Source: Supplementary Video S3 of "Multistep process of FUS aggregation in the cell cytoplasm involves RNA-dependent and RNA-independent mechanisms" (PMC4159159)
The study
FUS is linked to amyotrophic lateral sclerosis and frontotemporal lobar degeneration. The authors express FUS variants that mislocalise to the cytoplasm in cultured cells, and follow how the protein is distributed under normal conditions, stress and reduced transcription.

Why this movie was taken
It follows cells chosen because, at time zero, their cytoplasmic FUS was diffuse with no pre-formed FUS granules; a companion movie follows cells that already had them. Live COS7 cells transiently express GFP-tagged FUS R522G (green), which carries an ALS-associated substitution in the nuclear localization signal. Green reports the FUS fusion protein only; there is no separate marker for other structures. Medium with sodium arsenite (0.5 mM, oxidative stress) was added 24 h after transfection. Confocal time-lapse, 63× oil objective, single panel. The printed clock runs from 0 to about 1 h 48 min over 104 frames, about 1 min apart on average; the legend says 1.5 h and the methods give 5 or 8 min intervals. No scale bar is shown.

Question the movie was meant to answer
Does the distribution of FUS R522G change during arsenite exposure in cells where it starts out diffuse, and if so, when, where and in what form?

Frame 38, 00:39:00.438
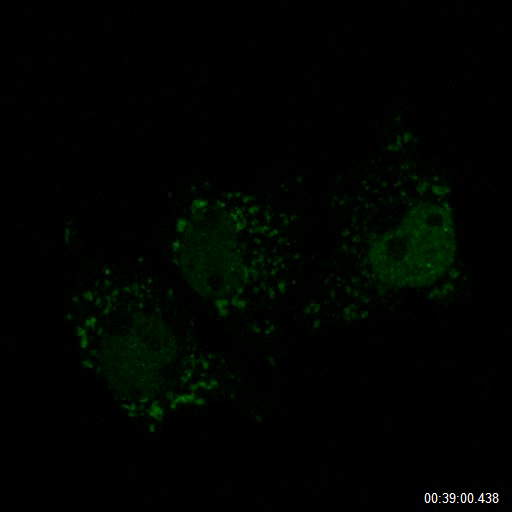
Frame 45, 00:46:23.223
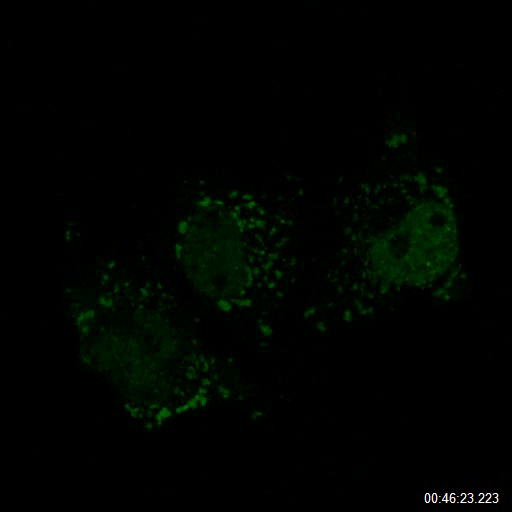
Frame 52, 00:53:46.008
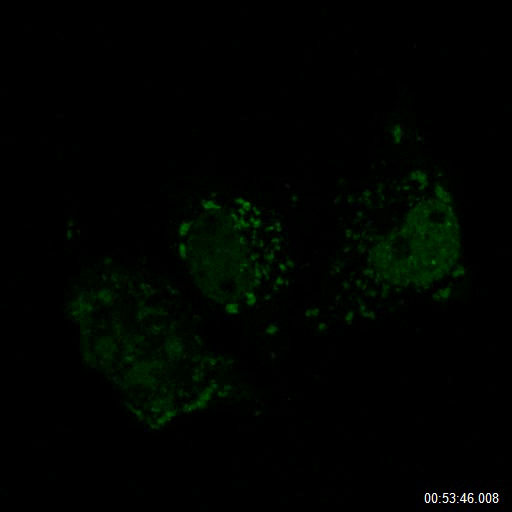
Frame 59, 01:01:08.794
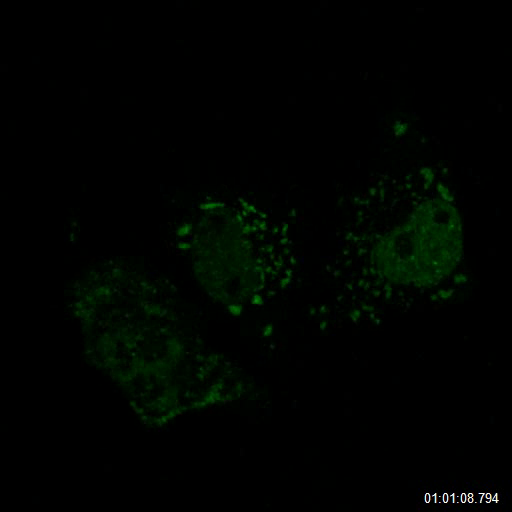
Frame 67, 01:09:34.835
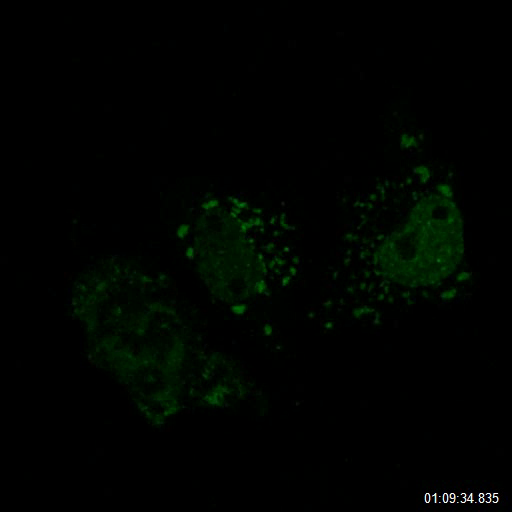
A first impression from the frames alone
One cell abruptly loses its nucleus-cytoplasm FUS boundary and most granules while its neighbours do not. Frames: the nuclear haze broadens from about 43 min and its border is gone by about 50 min. Most discrete granules fade or blur into haze and fine puncta, while both neighbours stay sharp. My earlier reading was that granule signal fell by about a third without a fall in total FUS. Inference: a failing nuclear barrier could release nuclear RNA and FUS into the cytoplasm and change the RNA:protein balance that holds granules together. ATP loss, acute toxicity or membrane damage could do the same. A local change in cell height, with the section now above the nucleus, is a serious rival. If real, granule loss here would be collapse under stress rather than recovery.

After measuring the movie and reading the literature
One cell deforms and loses FUS granules
About 45 minutes into arsenite, one of five treated cells loses the clean outline of its nucleus and much of its FUS granule signal; its bright FUS region changes shape without evening out, so a burst nucleus is not shown and injury or a change in cell height is more likely.

No test here can show why this cell changed: there is no DNA dye, envelope marker, viability dye or z-stack. What can be seen is one abrupt event in one of five arsenite-treated cells.

Three COS7 cells in this movie form FUS granules. Two keep them. In the lower-left cell the closed nucleus spreads toward the cell edge at frames 44-46 and is pierced by round dark areas by 47-50. Its granule signal peaks just before and then falls, by 13% to 55% at frames 56-60 depending on how a granule is defined; neither neighbour falls over that interval. A threshold-free measure agrees in direction. Fine detail drops only in this cell and its in-plane total holds within about 10% to frame 60, so bleaching and general defocus are excluded.

The first reader proposed that the nuclear barrier fails, mixing contents and dissolving granules. Some data favour it. Margin haze rises three- to four-fold as the outline goes, and signal falls in the centre while rising in the upper region and tail. But mixing should even out brightness. The bright domain keeps its mean and the cell's low, middle and high levels hardly change; what changes is shape. Late in the movie a bounded horseshoe domain with a dim moat is visible. It could be the same nucleus, lobed or cut at another height, or FUS-rich cytoplasm around a FUS-poor nucleus.

I favour acute injury with deformation, a changed section and partial loss of granules. Injury is inferred: the cell retracts but is not seen to die. A mainly optical change remains a serious rival, since total signal falls along with granules in the bottom and middle regions. In the tail the total is kept while granule signal falls, which an exit from the plane would not give, but farther out granule signal does not fall by frame 62, and clumps move, merge and persist there. So complete dissolution is not shown.

In video 2 granule signal rises through the run in both treated cells; the untreated cell of video 1 loses some granule signal slowly, without the event in sampled frames.

The paper uses this movie only for granule formation; the passages, Figures 1, 5, 7 and 9 and supplement text do not report this cell. The S6 image could not be opened. Reduced viability of FUS-mutant cells at this dose and faster granule disassembly after arsenite removal are published. What is left is a single unmarked case of granule loss under continuing stress.

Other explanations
1. Mainly optical: cell rises or swells through a fixed plane. About 0.20. For: single plane, only this cell blurs, margin haze rises, granules fade most in bottom and middle regions where in-plane total also falls (bottom 351 to 240, middle 851 to 729). Against: tail total is kept while granule signal falls; new dark bodies. Needs a z-stack.
2. Nuclear barrier failure with mixing that dissolves granules (reader's idea). About 0.15. For: margin haze rises three- to four-fold as the outline goes; central total falls while upper and tail totals rise. Against: no homogenisation for an hour, bright-domain mean and intensity percentiles kept, bounded bright/dim contrast late, core falls only 19 to 17 over the event. Bound FUS could mix slowly. Needs an NLS leakage reporter.
3. Mitotic entry. About 0.03. No rounding, plate or even haze.
4. Artefact. About 0.04. Neighbours in the same frames are unaffected; frame-difference peaks every 12 frames fit keyframes, not a sustained change.

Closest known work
Nearest, PMC3766239 (opened, passages): mutant GFP-FUS granules disassemble faster after arsenite is REMOVED. Same kind of protein and stress; here arsenite stays on and one cell deforms. No nuclear outline loss in the passages seen.
PMC8733393 (opened, passages): 0.5 mM arsenite for 1 h gives about 70-75% viability in FUS-deltaNLS SH-SY5Y cells against 85-90% in wild type; granules often persist. Makes one failing cell unsurprising; no single-cell collapse in passages seen.
PMC9138870 (opened, passages): 0.5 mM arsenite impairs nuclear import independently of stress granules; not barrier rupture.
PMC8909843 (opened, passages): live GFP-TIA1 granules form in arsenite and dissolve on withdrawal.
PMC5935713 and PMC11322923 (search abstracts only): passive FUS egress; drug oncosis with nuclear swelling. Leads only.
Left as new: a single unmarked cell whose FUS becomes less granular while arsenite is still present, together with abrupt nuclear deformation. Search was limited to open papers and found no exact match.

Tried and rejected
Nuclear area tracking: spills into granules near frame 41, so swelling before the event is not claimed. Bleaching and global focus: rejected by neighbours. Even dilution of nuclear FUS: not seen. Nuclear enlargement as a predictor: video 2's lower cell section enlarges (about 3,600 to 4,700 px, approximate) without collapse. Mitosis: shapes do not fit. Granule amount: three definitions plus a threshold-free check agree on direction, not size. Tail as proof of dissolution: too strong, since clumps move, merge and persist.

